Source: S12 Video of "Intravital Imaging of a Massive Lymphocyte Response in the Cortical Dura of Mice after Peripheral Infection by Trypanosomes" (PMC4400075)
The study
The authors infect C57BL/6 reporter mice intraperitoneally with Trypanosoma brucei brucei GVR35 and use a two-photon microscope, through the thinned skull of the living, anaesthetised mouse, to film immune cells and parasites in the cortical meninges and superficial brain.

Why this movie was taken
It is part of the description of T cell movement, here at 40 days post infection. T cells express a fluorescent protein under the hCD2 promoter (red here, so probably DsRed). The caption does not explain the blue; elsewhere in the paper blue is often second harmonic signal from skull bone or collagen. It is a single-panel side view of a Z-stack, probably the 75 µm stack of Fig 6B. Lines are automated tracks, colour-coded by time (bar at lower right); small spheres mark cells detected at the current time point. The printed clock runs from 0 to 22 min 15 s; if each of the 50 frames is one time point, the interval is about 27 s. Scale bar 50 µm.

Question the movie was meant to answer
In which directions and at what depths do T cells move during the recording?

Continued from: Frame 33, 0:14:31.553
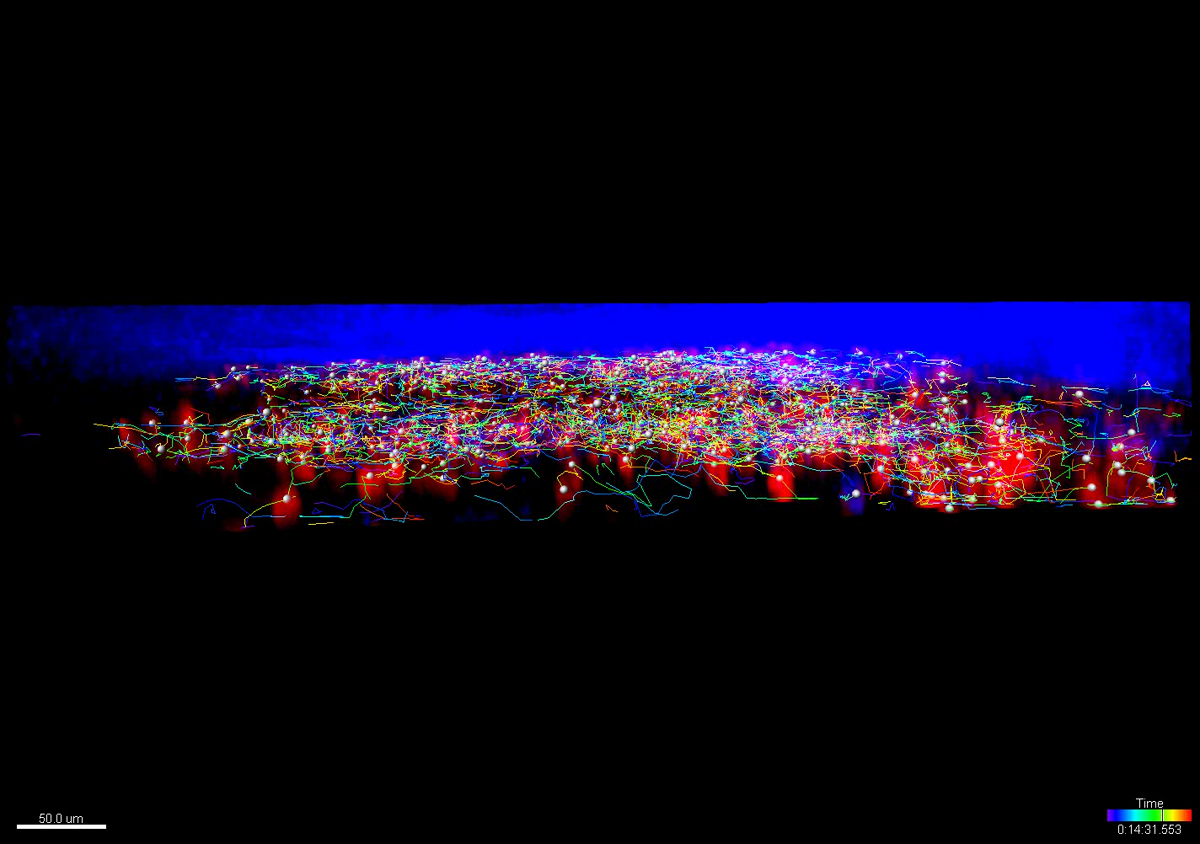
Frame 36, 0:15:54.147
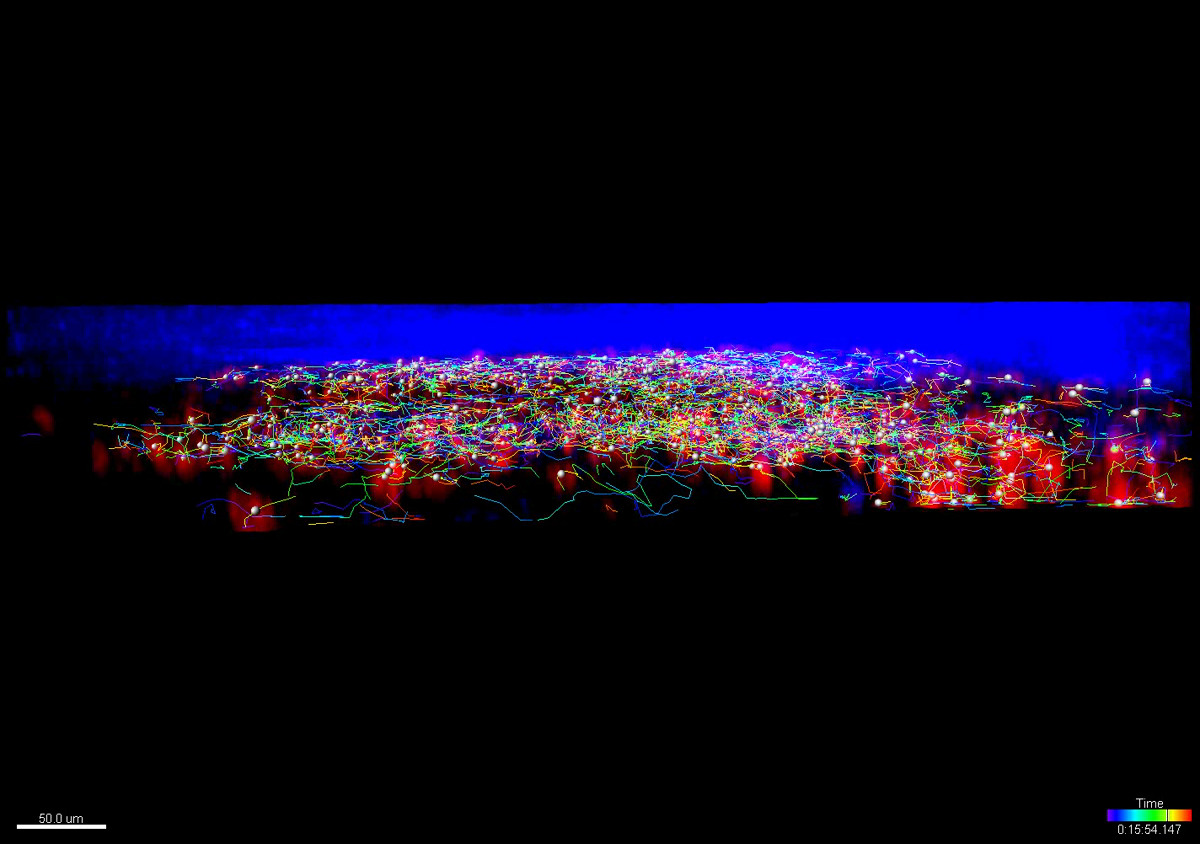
The T cells continue to trade depths while entering and leaving the infiltrate's borders. The cell that sank almost vertically at the sparse side now crawls about 18 µm outward and 7 µm deeper, fastest at first, and its reporter reaches the stack floor. Beneath the crowded band, the climber from the floor continues about 11 µm toward the sparse side and rises another 6 µm. Between them, a deep T cell probably rises about 8 µm in the first step, then pauses.

Beyond the sparse border, an untracked reporter-positive body brightens and shifts roughly 15 µm inward at constant depth, probably a T cell crawling in. At the lateral edge, reporter spreads outward near the floor, probably through arrivals or overlap. By the deep second-harmonic structure, the dim reporter that had held one place for many minutes falls to near background and its marker is lost, so that cell has probably slipped out of the volume or bleached below detection. Simultaneous sinking and climbing elsewhere still argue against tissue drift or net descent.

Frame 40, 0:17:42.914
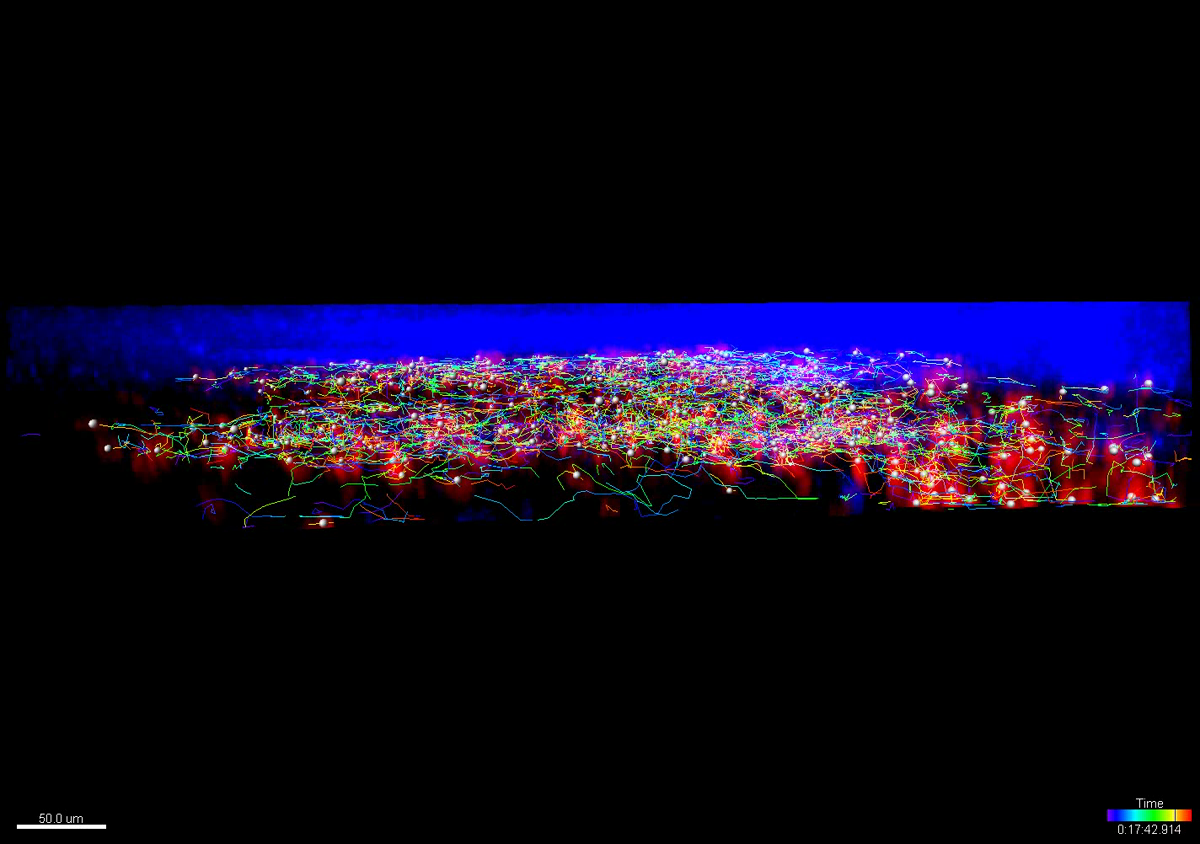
The T cells are still switching between descent and layer-parallel crawling, and some are crossing the imaged borders. In the lateral infiltrate, one drops about 18 µm to the stack floor, fastest in the third quarter of the interval, then slides about 9 µm outward. Two nearby T cells, one near the bone and one deeper, stay within about 2 µm, so tissue drift cannot explain this. The change from sinking to sliding may mean the cell meets a layer or fibre, but none is resolved.

At the sparse side, the earlier descender sinks another 9 µm to the floor before its marker is lost halfway through. Its reporter outlasts the marker on the outward side and drifts outward as it fades, so the cell may be crawling on untracked rather than only sinking out below. A marker about 36 µm inward is more likely another T cell, because that single step would be unusually fast.

The untracked body beyond this border probably continues about 28 µm inward at nearly constant depth and gains a marker, supporting inward crawling. These descents and exits show depth change, not brain entry, as the pia is unmarked.

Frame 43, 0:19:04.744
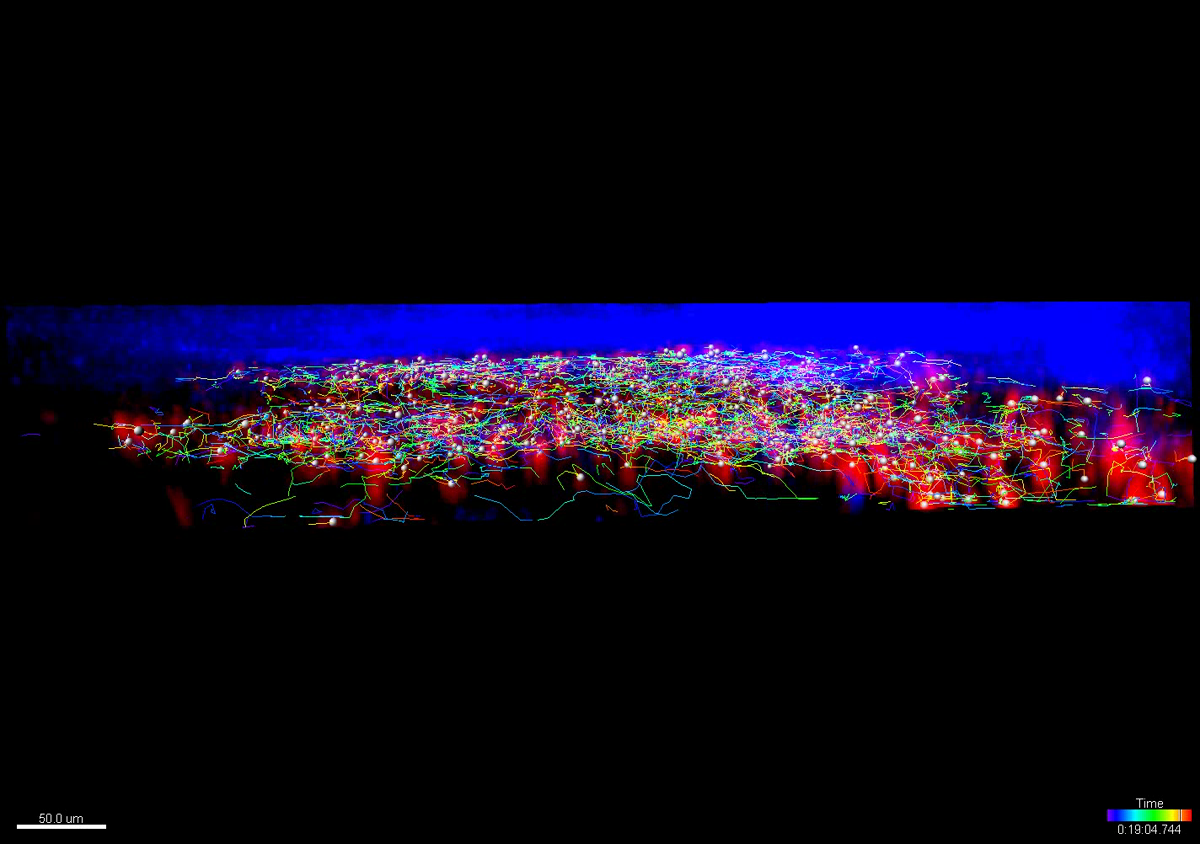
The T cells at the sparse border are now crawling into the infiltrate almost parallel to the skull. The newcomer noted earlier advances about 25 µm inward while sinking only about 4 µm, fastest at first, and its reporter moves with it. A second T cell follows for about 11 µm, leaving the two close in this view, although side projection cannot show contact. Deeper, an untracked reporter-positive body strengthens midway and drifts outward. It lies on the course of the descender that lost its marker, so it is probably the same T cell crawling away from the infiltrate, though a new arrival is possible.

In the lateral infiltrate, one near-bone T cell drops about 7 µm, then slides about 8 µm inward in the last step, while a neighbour stays within about 2 µm. Reporter strengthens at the floor, so some cells have probably descended or arrived. A floor cell closer in loses marker and reporter, probably leaving, and at the field edge a newly detected T cell moves about 8 µm outward. Local exchange thus continues without established net descent or brain entry.

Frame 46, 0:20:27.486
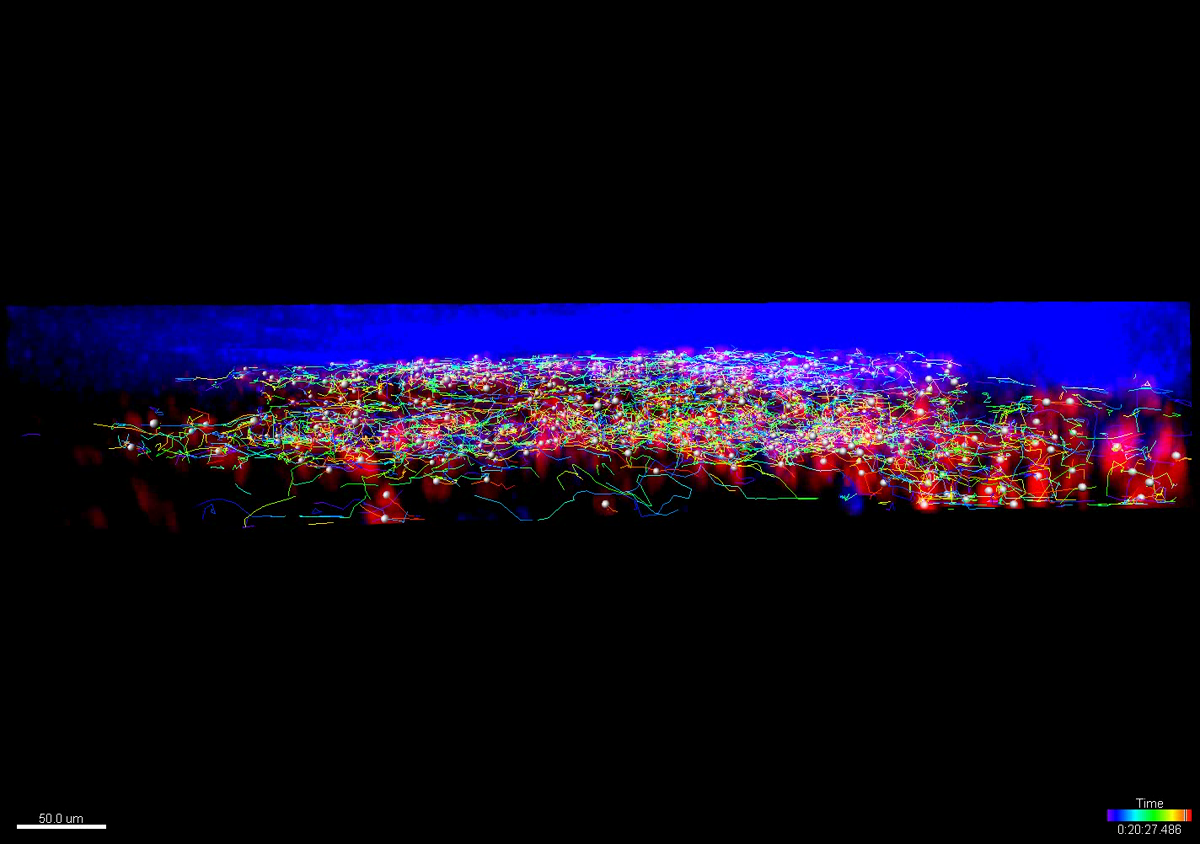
T cells are still moving up and down within the infiltrate while others cross its borders. At the sparse side, the slow floor cell loses its marker in the first step, and a neighbouring T cell just inward, faintly visible before, gains one. This second cell sinks about 8 µm back to the floor while crawling about 15 µm inward, mostly in the last step, and its reporter brightens. Another T cell is then detected just above it, so an arrival probably contributes to the signal. Beyond this border, reporter around the earlier inward-moving pair fades, while deeper an untracked body keeps drifting outward and a second one appears, probably T cells leaving and entering, although their identities cannot be followed.

At the lateral edge, a T cell advances about 10 µm inward at nearly constant depth, with stronger reporter around it. Nearby, another sinks about 6 µm with reporter strengthening below it, while two neighbours stay within 4 µm, excluding drift. Descents and layer-parallel runs side by side fit local searching; net movement toward the brain is still not evident.

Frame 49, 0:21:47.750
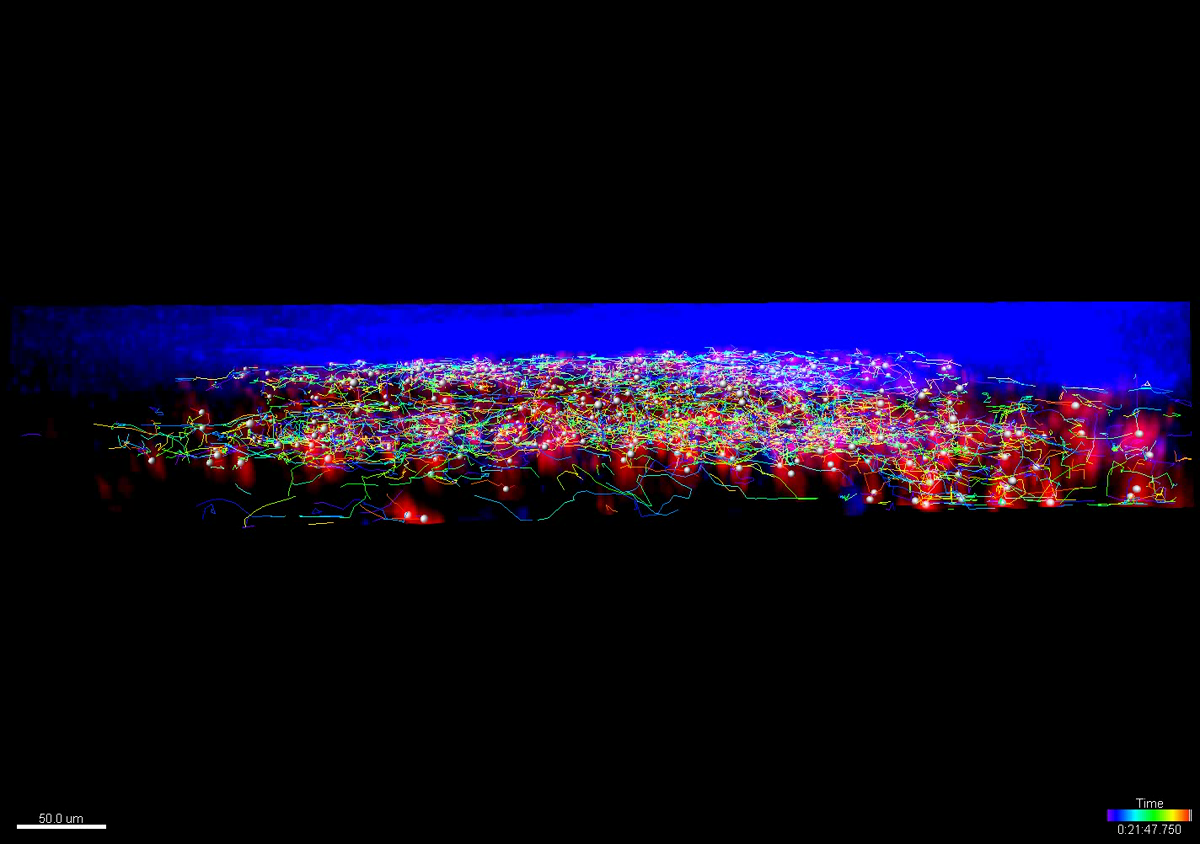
The T cells are still sliding along layers as others climb or sink. At the sparse-side floor, one runs about 22 µm inward at steady speed and constant depth. The T cell detected just above it follows, moving about 12 µm inward and sinking about 11 µm, mostly in the last step. Their persistent separate markers support two cells sharing the bright reporter. A common fibre or vessel may guide them, but none is resolved.

In the lateral infiltrate, a near-bone T cell slides about 16 µm outward at nearly constant depth, fastest at first. Farther out, another moves about 13 µm outward while rising about 7 µm, and one nearby sinks about 8 µm to the floor in the last step. A floor cell closer in stays within 2 µm, excluding drift. Marker and reporter disappear at the outer edge, probably as a cell leaves. Late in the recording, local exchange still fits searching in layered tissue, without established net descent or brain entry.

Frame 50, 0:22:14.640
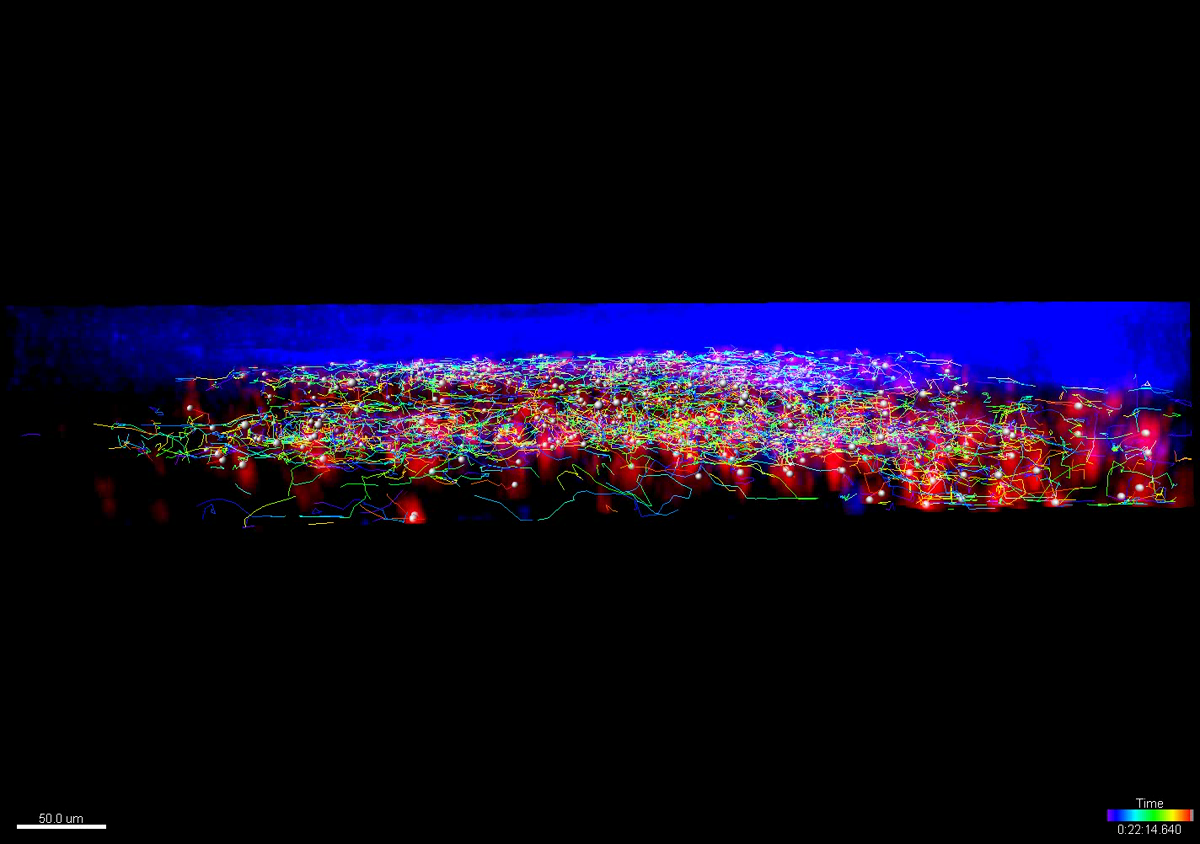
The T cells end the recording still searching individually. At the sparse-side floor, the two that ran inward stop advancing together: the trailing one moves about 4 µm further while the leader backs up about 6 µm, so their markers nearly coincide. They may be meeting, but this projection cannot show contact, and the reversal weakens the idea of a guiding fibre. At the outer lateral edge, a deep T cell slides about 5 µm inward at constant depth beside one that stays within 2 µm. Another floor cell loses its marker although reporter persists, so its departure is uncertain. Beyond the sparse border, untracked reporter-positive bodies brighten, perhaps T cells entering the volume.

Over 22 minutes, T cells move mostly along layers at every depth, most strictly just under the bone, and change depth in both directions, most freely in the lateral infiltrate. Among cells that can be followed outside the densest band, steps toward and away from the brain balance. That fits local searching with exchange across the imaged borders; net descent or brain entry is not established.

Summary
In the inflamed meninges of a trypanosome-infected mouse, T cells crawl individually, with pauses, bursts and reversals that fit local searching. From the start, the reporter shows them packed in a band beneath the skull bone and reaching the stack floor mainly at one side. The study's uninfected mouse, by contrast, shows one moving and two stationary T cells. In the first 54 s, one moved about 17 µm sideways and 13 µm deeper while a neighbour barely shifted, so tissue drift cannot explain the motion. Near-bone cells mostly slid parallel to the skull (2:42, 13:09). Deeper cells also rose, for example by about 12 µm around 6:19 and 11:47 and 11 µm by 14:32, and sank, for example by about 18 µm by 17:43. Reporter and markers appeared and vanished at the sides and floor, probably as cells crossed the imaged borders. From 16 to 19 min, a probable newcomer crawled into the sparse border. At 22:15 the infiltrate kept its general layout, despite local redistribution; reporter dimmed by about a sixth overall, so slow fading may partly be bleaching. Chemokines, matrix and antigen-presenting cells may steer these cells, but none of these cues is labelled.

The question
T cells move mainly parallel to the skull at every depth, most strictly just under the bone. Paths are more mixed in the lower half of the crowded band, which spans roughly the first 60 µm by the scale bar, and at the crowded lateral side. Outside the densest band, followed cells stepped toward and away from the brain equally often, with a mean vertical step of zero within about 0.2 µm. Depths are approximate because of axial blur and perspective. The displayed stack measures about 119 µm by the scale bar, so if it is really 75 µm, distances and speeds here are up to 1.6 times too large.

The movie answers this partly. The track layout is visible in every frame. The intervals ending at 6:19, 11:47, 14:32 and 17:43 show depth change best. Dense overlap hides individual cells in the band, one horizontal direction is hidden by the side view, and the unmarked pia prevents assigning meningeal layers or showing brain entry. In other *T. brucei*-infected mice, most of these T cells appear to lie in the dura (PMC5595162).

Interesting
1. Toward the sparse side, tracks form two denser sheets, one near the bone and one about 30 µm deeper; mid-field cells show no clear gap. T cells may occupy separate planes, perhaps within the dura or in dura and leptomeninges. Cells in the upper sheet look smaller, hence farther away, so perspective may create part of the pattern. I am moderately sure of the pattern, unsure of its cause. Labelling vessels and the arachnoid barrier, then counting crossings in a view without perspective, would test it.

2. Infiltrate reaches the floor mostly at one lateral side and persists there. A vessel, thicker dura or tilted tissue could explain this; a sulcus could not, as the mouse cortex has none (PMC5595162). I am confident of the asymmetry, but its cause is a guess. A vascular dye, a pial marker and a deeper stack would separate these options.

3. Some T cells pause, then run more than 20 µm in about a minute, and some reverse. Pauses could reflect antigen contacts: another movie of this study shows a T cell staying with a dendritic cell for 20 min. I am fairly sure of stop-and-go movement; contact here is speculative. Imaging CD11c-positive cells and T cell calcium together, then blocking MHC, would test whether pauses depend on antigen.

